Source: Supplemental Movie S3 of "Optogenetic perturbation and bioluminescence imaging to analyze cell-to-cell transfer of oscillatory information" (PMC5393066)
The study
The authors combine light-controlled gene expression with single-cell bioluminescence imaging in cultured mouse C2C12 myoblast-derived cells, to study how cells handle time-varying inputs to Hes1, a Notch effector that represses its own gene and was already known to oscillate every 2-3 h.

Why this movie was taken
It is the light-pulse condition, paired with a dark control movie. The cells carry a destabilised luciferase driven by the Hes1 promoter (brighter means more reporter expression) and hGAVPO, which induces Hes1 in blue light. They are cocultured with feeder cells constitutively expressing Dll1. Blue light is given for 2 min every 2.75 h. Left: luminescence (greyscale). Right: the same field with tracked cells coloured by the computed phase of their reporter signal; no colour key is visible in the frames supplied. The printed clock gives hours since illumination began (0.0 to 18.8 hr; about 5 min per frame, inferred). A blue rectangle at upper right marks illumination. No scale bar is visible.

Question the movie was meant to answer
How do reporter brightness and phase behave over time, in individual cells and across the population, under repeated light pulses?

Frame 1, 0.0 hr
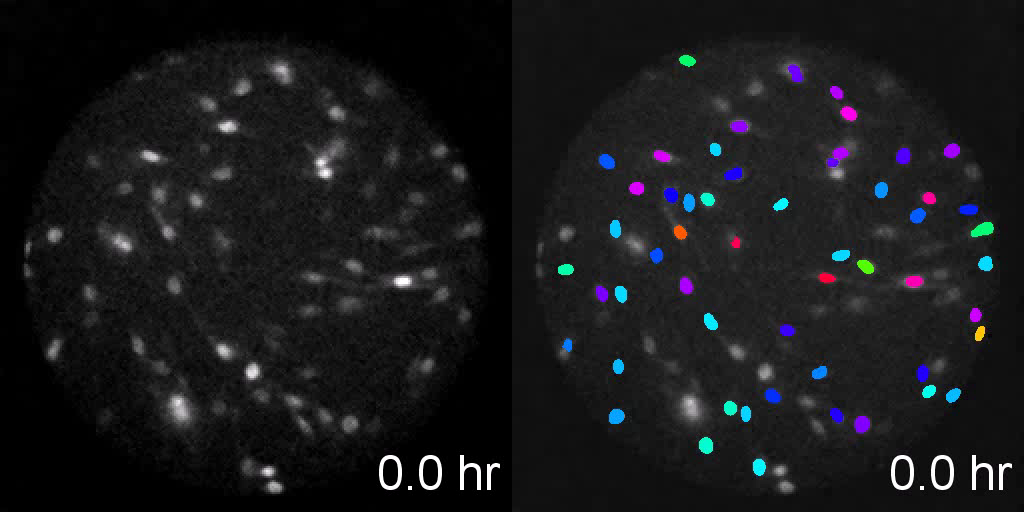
Each C2C12-derived reporter cell runs a delayed negative-feedback loop: Hes1 protein represses the Hes1 promoter, then decays, and transcription resumes. From other work, short-lived Hes1 mRNA and protein make this cycle repeat every 2-3 h. Dll1 on the feeder cells should sustain drive through Notch, whose cleaved intracellular domain activates Hes1. The feeders are presumably present but dark, as only reporter cells are described as carrying luciferase. Because that luciferase is destabilised, brightness tracks recent promoter activity rather than Hes1 protein itself. Blue light makes hGAVPO dimerise and drive extra Hes1, so each pulse should repress the reporter after a delay. Pulses every 2.75 h, close to the natural period, test whether independent oscillators can be entrained.

At time zero the cells differ widely in promoter output, from barely above background to very bright. Some of this is probably cycle position, some lasting differences in expression level, which one frame cannot separate. The tracked cells are not in step: nearby cells, as in the cluster right of centre, hold quite different phases. Nor are they evenly spread, since most occupy one broad part of the cycle, with few in the rest. Without a key, I cannot say whether that part is rising or falling.

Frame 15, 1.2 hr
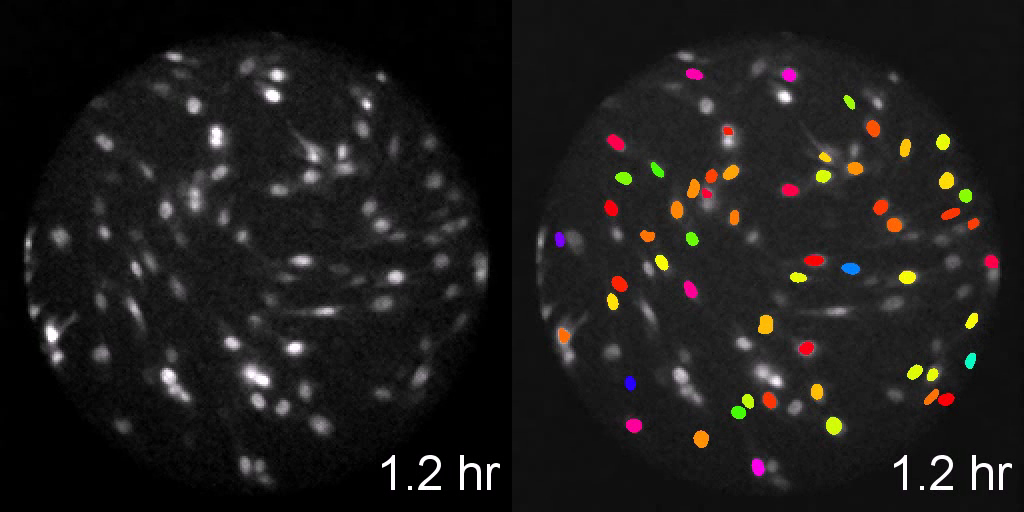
Most cells have climbed out of low Hes1 promoter output, peaked together at about 0.9-1.0 h, and now sit at or just past that peak. The luminescent population is clearly brighter than at the start and many formerly faint cells stand out. Individually followed cells move through the phases in one consistent order, mostly covering a third to just under half a cycle in 1.2 h, in line with a period near 3 h. The brightest cell at the start, right of centre, has dimmed while its phase moved ahead of the majority. This resolves the earlier uncertainty: the crowded part of the cycle was mainly the trough and rise.

Underneath, Hes1 protein had probably decayed enough to release its promoter, and is now rebuilding repression. Light-induced Hes1 may add to that repression after a delay, but the rise itself began too early, and in the wrong direction, to come from it. The paired dark culture shows no common rise over the same hour, so handling alone is a weaker explanation. Cells remain grouped but spread, with a few clear stragglers. Because they started grouped, this is not yet evidence of entrainment.

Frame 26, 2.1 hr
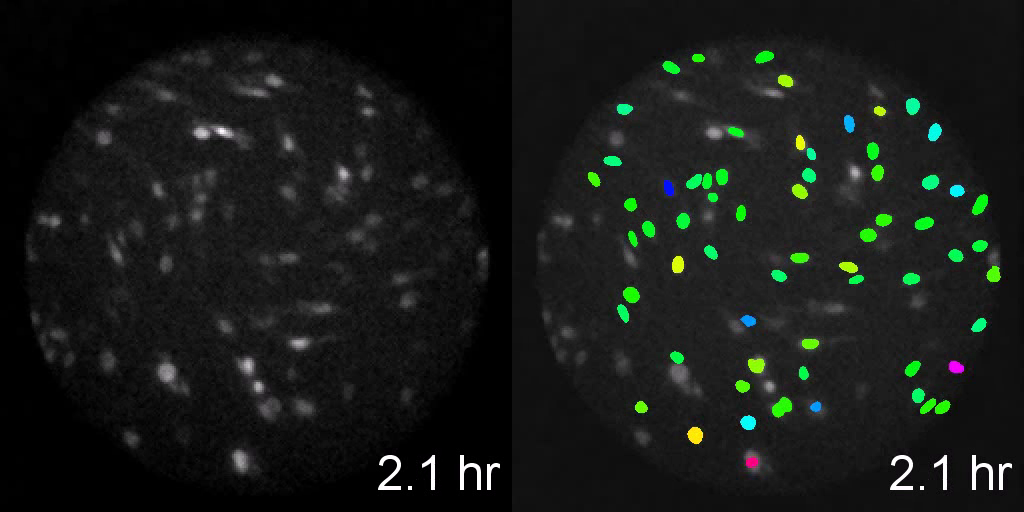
The reporter cells have largely shut down the Hes1 promoter together: luminescence falls across most of the field, and the tracked cells pass from near the peak into a shared falling phase. The destabilised luciferase probably decays fast enough for the dimming to follow transcription closely. Hes1 protein has probably accumulated enough to repress, both from the endogenous peak and from hGAVPO-driven expression after the first pulse; one cycle cannot separate these.

The phases have also bunched further. Cells near the peak advanced a little over a quarter of a cycle in 0.9 h, while those already declining moved only slightly less. This fits an extra repressive input pulling the cells together. An uneven waveform, in which phase naturally slows on the decline, could add to it, but cells in the paired dark culture slow by a similar modest amount and are only weakly grouped at this time, so it is unlikely to be the main cause.

A few cells stay bright or out of step, including one near the lower edge whose phase jump is probably a tracking switch.

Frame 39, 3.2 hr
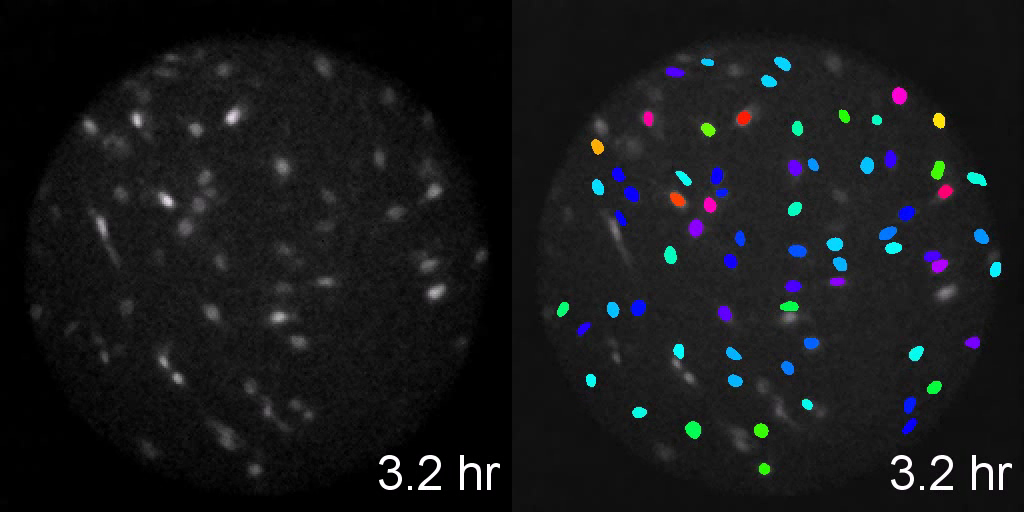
The reporter cells have passed through their second trough, and the Hes1 promoter is starting to switch back on. Luminescence fell to its lowest at about 2.6-2.7 h, when the second light pulse was given. By 3.2 h scattered cells are brightening and faint ones reappear, while many followed cells have moved from the falling phase into the trough and early rise. Hes1 protein has probably decayed enough to release its own promoter. The pulse is unlikely to have caused this: the leading cells were already advancing before it, and light-induced Hes1 should repress, after a delay for transcription and translation.

The spread has reopened. Most cells advanced between a fifth and a third of a cycle in 1.1 h, but one near the upper right edge covered more than half and a few laggards only about a seventh. That weakens the case for a lasting reset by the first pulse. It probably reflects noisy timing of the escape from repression in each cell, or genuine period differences, more than an uneven waveform shared by all cells.

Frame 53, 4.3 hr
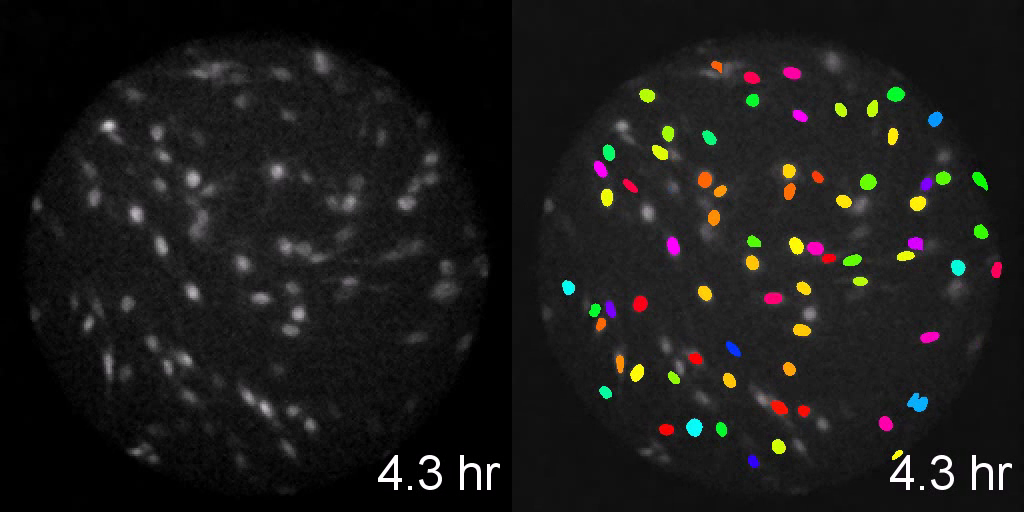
The reporter cells have completed their second burst of Hes1 promoter activity and are turning it off again. Luminescence rose across the field to a broad peak at about 3.7-4.2 h, about a third weaker per tracked cell than the first, and has just begun to fade. Many followed cells have moved from trough or early rise to near or just past the peak. Rebuilding Hes1 protein probably drives this turn, with pulse-induced Hes1 perhaps now adding to the repression.

The spread has widened further rather than closed. Grouping was loosest at about 3.8-4.0 h, and only starts to recover now. Several cells still in the trough at 3.2 h swept through more than half a cycle, others stayed in the trough or rise, and the few already declining advanced only about a sixth. Cells probably leave repression at individually variable times, so a weaker collective burst is expected even if each cell still pulses strongly.

Both peaks came roughly 1-1.5 h after a pulse. That fits light locking, but the natural period is too similar for two cycles to show it.

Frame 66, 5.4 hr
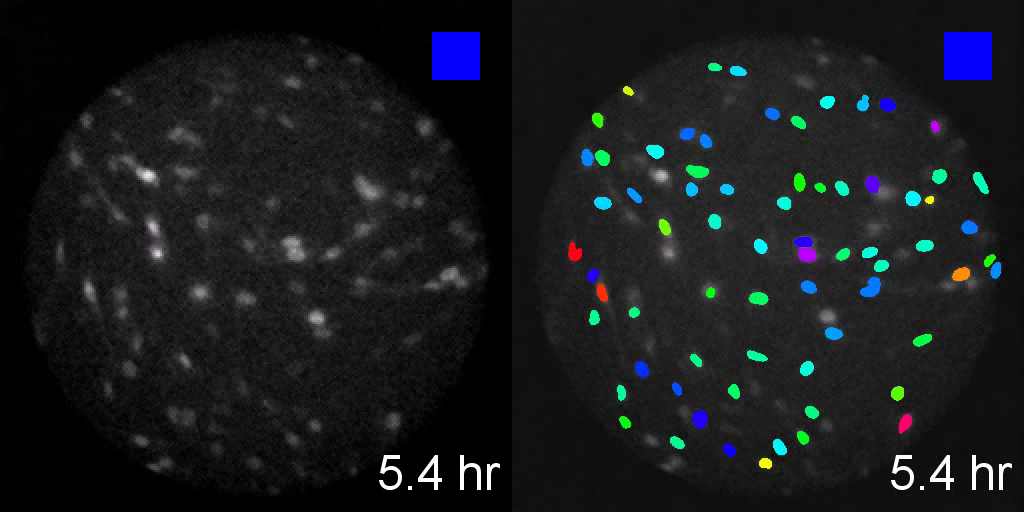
The reporter cells are in the repressed half of their second Hes1 cycle, and most reach the new light pulse with falling or low promoter output. Luminescence fades across the field from 4.3 h to a low at about 5.0-5.3 h, just before the pulse, and the followed cells now occupy mainly the late decline and trough. Hes1 protein from the endogenous burst, perhaps topped up after the 2.75 h pulse, probably sustains this shutdown; the pulse now starting is too recent to contribute.

The cells have bunched again during the fall. Several that were still before the peak advanced about half a cycle, while most already in decline moved somewhat over a quarter. Latecomers thus caught up, as a repressive input that cuts their burst short would make them do, although a slightly slower decline in every cell would help.

Some cells remain out of step: one near the left side brightened late and then dimmed, while another at the right edge left its trough, brightened and passed its peak. Light again arrives when most promoters are low, as at 2.7 h, which is compatible with locking but not yet proof.

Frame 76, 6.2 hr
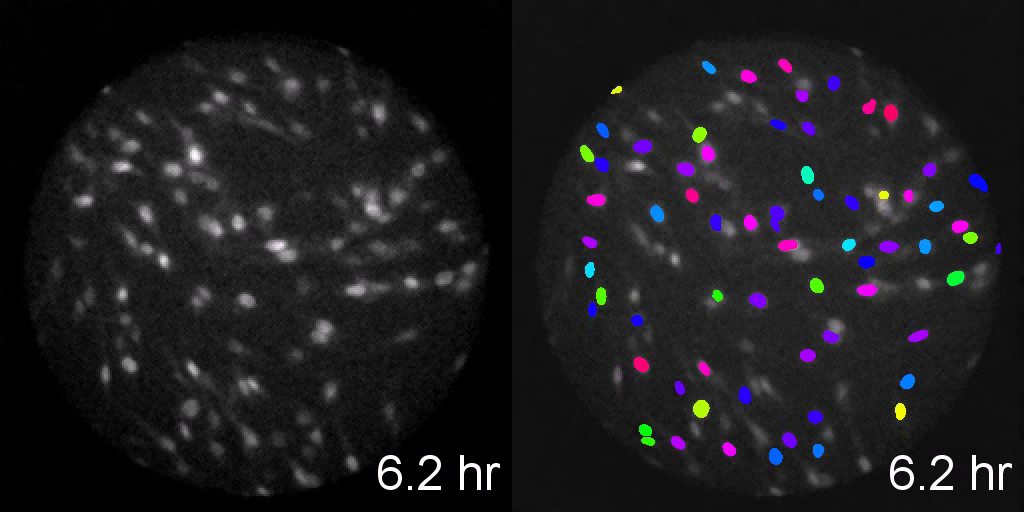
The reporter cells are entering their third wave of Hes1 promoter activity. Luminescence was lowest from about 5.0 to 5.4 h, then climbed across the field as most followed cells passed through the trough into the rise, advancing roughly a third of a cycle in 0.8 h. Repression has probably lifted because Hes1 protein from the last burst decayed. The third pulse is an unlikely trigger, since the Hes1 it induces needs time to be made and should then repress.

The spread has reopened with the rise, as it did in the previous cycle. A bright cell right of centre peaked near 6.0 h and is already fading, while one above the central cluster has barely left its decline. A few apparent near-full cycles in under an hour are probably noise or tracking errors.

This low point came about 2.6 h after the previous one, close to the light interval. That strengthens the case for locking, but a free-running period this long would look the same.

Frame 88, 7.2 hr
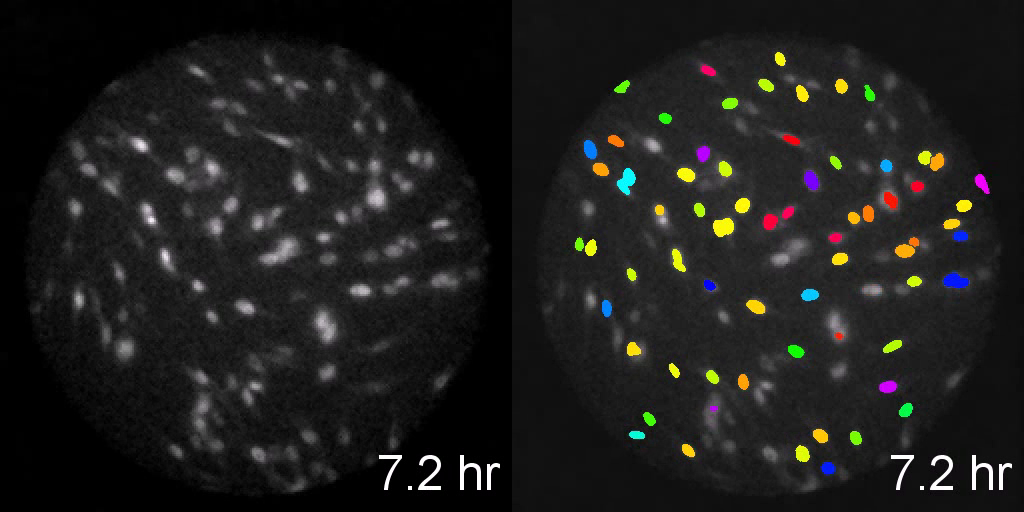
The reporter cells have gone through their third peak of Hes1 promoter activity and most are now turning it off. Luminescence stayed high until about 6.8 h and has since faded modestly, while the majority advanced roughly a third of a cycle, from rise to early decline. A very bright cell in the upper left part of the field did this clearly, dimming as its phase passed the peak. Rebuilt Hes1 protein is probably closing the promoter. Hes1 induced by the pulse at about 5.5 h has now had time to help, but its share cannot be separated.

A minority keeps its own timing. Several cells still in decline at 6.2 h are only now near their trough or early rise, about half a cycle from the majority; one below centre hardly advanced until about 6.9 h, then sped up. The pulse may have prolonged its repression, but a naturally slow decline would look similar.

This peak came about 1.3 h after light, so population timing continues to match the pulses without yet proving entrainment.

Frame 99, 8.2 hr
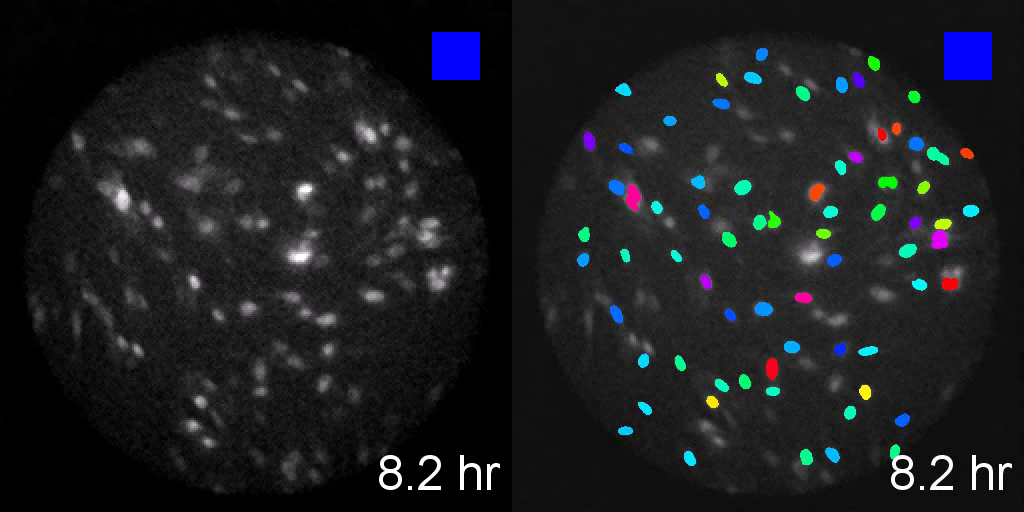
Most reporter cells have shut the Hes1 promoter down again and meet the new light pulse late in their decline or near the trough. Their luminescence fades from 7.2 h to a low at about 8.0-8.1 h while their phase advances by roughly a quarter to a third of a cycle. Hes1 protein made during the last burst is probably still repressing. The pulse now starting cannot have contributed.

The majority drew together through the falling phase, most tightly at about 8.0 h, and is now beginning to spread as leaders leave the trough. Grouping before the pulse and loosening after it repeats the earlier cycles.

A minority is close to antiphase. A cell just above centre brightened while its neighbours dimmed and is now around its peak, and one toward the left climbed from late decline to near its own peak, as did cells at the right edge. The cell above centre had kept with the majority at first, then lingered in its trough at about 6 h, so it slipped out of step rather than never being in it. Light therefore reaches these cells with active promoters. If pulses entrain, the outliers should shift toward the group over later cycles; if not, they should keep their offset.

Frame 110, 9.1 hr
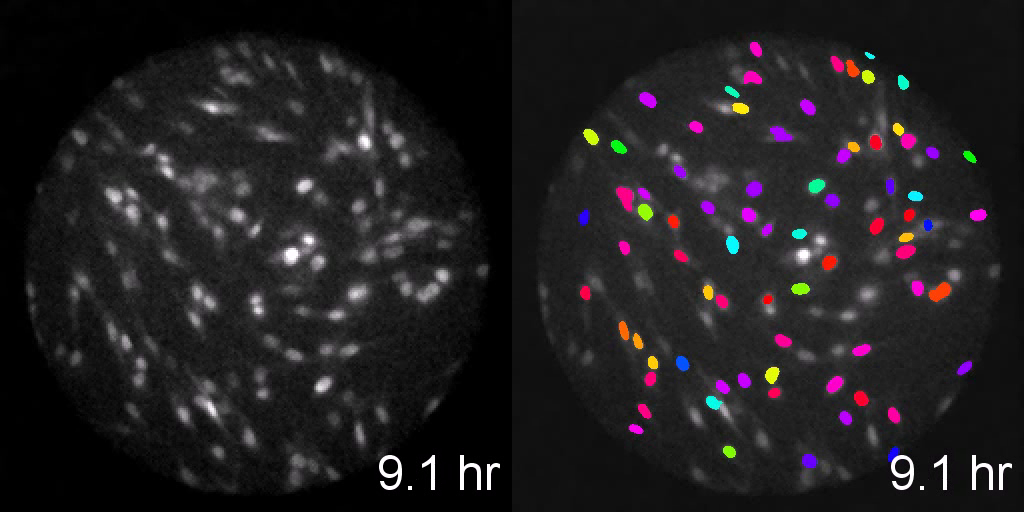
The reporter cells are switching the Hes1 promoter on for a fourth wave. Luminescence was at its low at 8.0-8.1 h, then rose across the field as most followed cells moved from late decline or trough into the rise, advancing about a third of a cycle in 0.9 h. Repression has probably lifted as Hes1 protein from the last burst decayed. The rise began about when the pulse was given, before light-induced Hes1 could plausibly have built up. This low follows the previous one by about 2.8 h.

The outliers have not joined. The cell just above centre went from its peak into decline, dimming slightly, and the one toward the left also passed its peak. Both kept roughly their original lead over the majority, so this pulse shows no obvious pull yet, although its Hes1 may still be accumulating. A few cells in decline, such as one near the upper right edge, advanced only about a tenth of a cycle while others in decline covered about a quarter, so the length of repression differs from cell to cell.

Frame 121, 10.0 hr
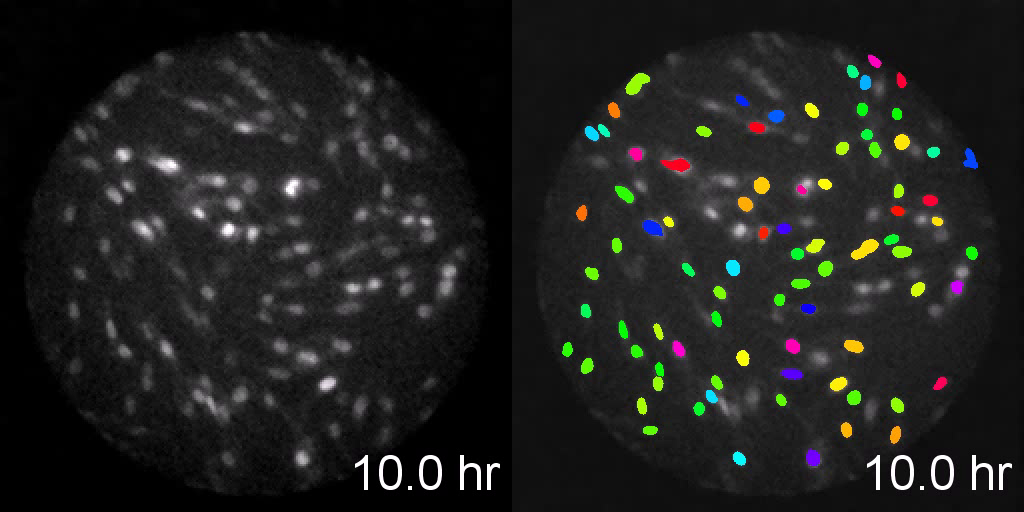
The reporter cells have completed their fourth peak of Hes1 promoter activity, and most are now repressing it. Luminescence was highest until about 9.4 h and then faded, especially toward the left and lower parts of the field. Most followed cells moved from the rise through the peak into decline, about a third of a cycle in 0.9 h. They spread further apart around the peak, to about 9.7 h, and are only now beginning to regroup on the decline. Hes1 protein made in this burst is probably closing the promoter. Hes1 from the 8.25 h pulse could now be helping, and the peak again came about 1 h after light.

The two outliers still resist alignment. The cell just above centre dimmed, passed its trough and brightened toward a new peak, while the one toward the left went from early decline to early rise. Both remain far from the majority, so four pulses have not captured every cell. The cell above centre is also becoming compact and two-lobed, probably entering division, so part of its brightening may come from rounding and its phase is less reliable. A bright elongated cell in the upper left is peaking late, whereas one left of centre has barely moved near its trough.

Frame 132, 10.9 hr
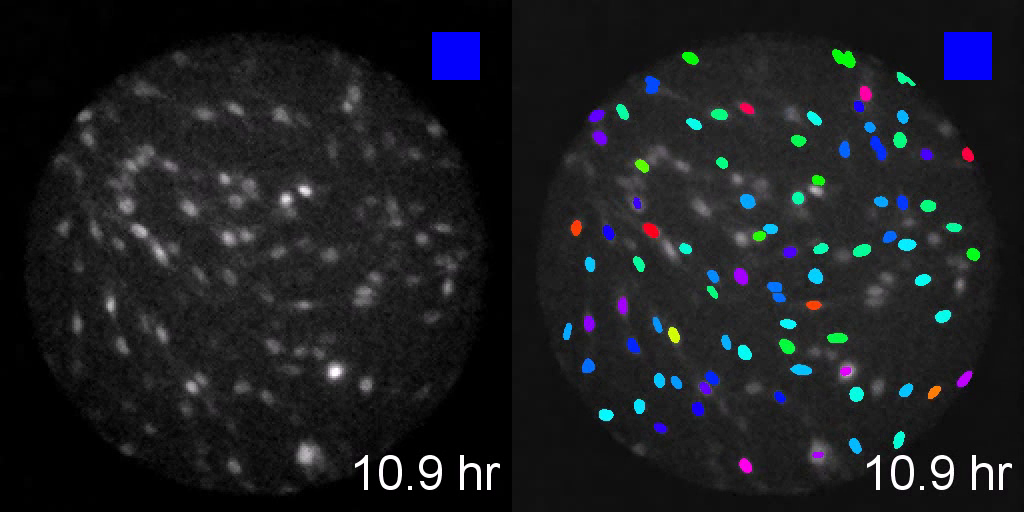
The reporter cells have shut down the Hes1 promoter after their fourth burst, and most meet the new light pulse between mid-decline and trough. Luminescence faded across much of the field to a low at about 10.7 h, while the majority advanced roughly a quarter to nearly two fifths of a cycle and regrouped. Hes1 protein from the burst is probably repressing, with some perhaps contributed by the 8.25 h pulse. The population has now met successive pulses in a similar low or falling state, as locking would require, though a matching natural period remains possible.

Several late cells caught up. The former outlier just above centre split in two by about 10.4-10.7 h and dimmed, and its tracked half now sits close to the majority; light may have captured it, but division could equally have reset it. A cell at the right edge also went through its peak into decline. Others stay opposed, including a cell just below centre that went from trough to near its peak. A cell toward the lower right became brighter and rounder while its neighbours faded; its phase suggests rising promoter activity, but rounding before division could also concentrate its light.

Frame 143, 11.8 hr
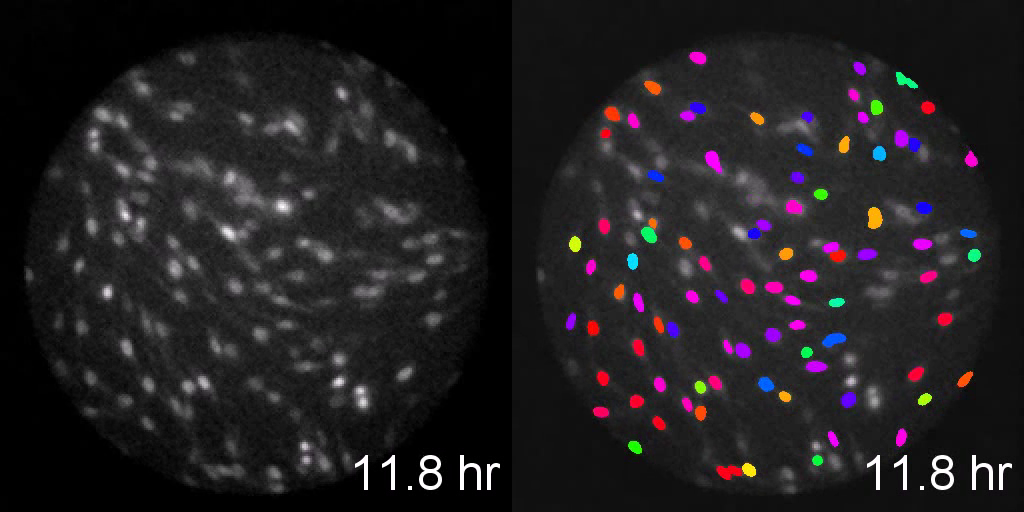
The reporter cells are driving the Hes1 promoter into a fifth wave. Luminescence was low at 10.9 h, then climbed across the field as most followed cells moved from late decline or trough into the rise, with leaders nearing the peak. Many covered a third of a cycle or more in 0.9 h. Hes1 protein from the last burst has probably decayed. The rise was under way by about 11.2 h, too soon for newly induced Hes1 to explain it, and again follows the previous low by about 2.7 h.

The spread has reopened, with laggards above centre and at the right edge. The opposed cell just below centre passed its peak into decline, so it remains far ahead of the majority.

The bright, rounded cell toward the lower right split into two by 11.2 h, as did one near the lower edge, and a neighbour of the first apparently followed. Mitotic rounding therefore probably explains much of the earlier brightening, making phases around division unreliable.

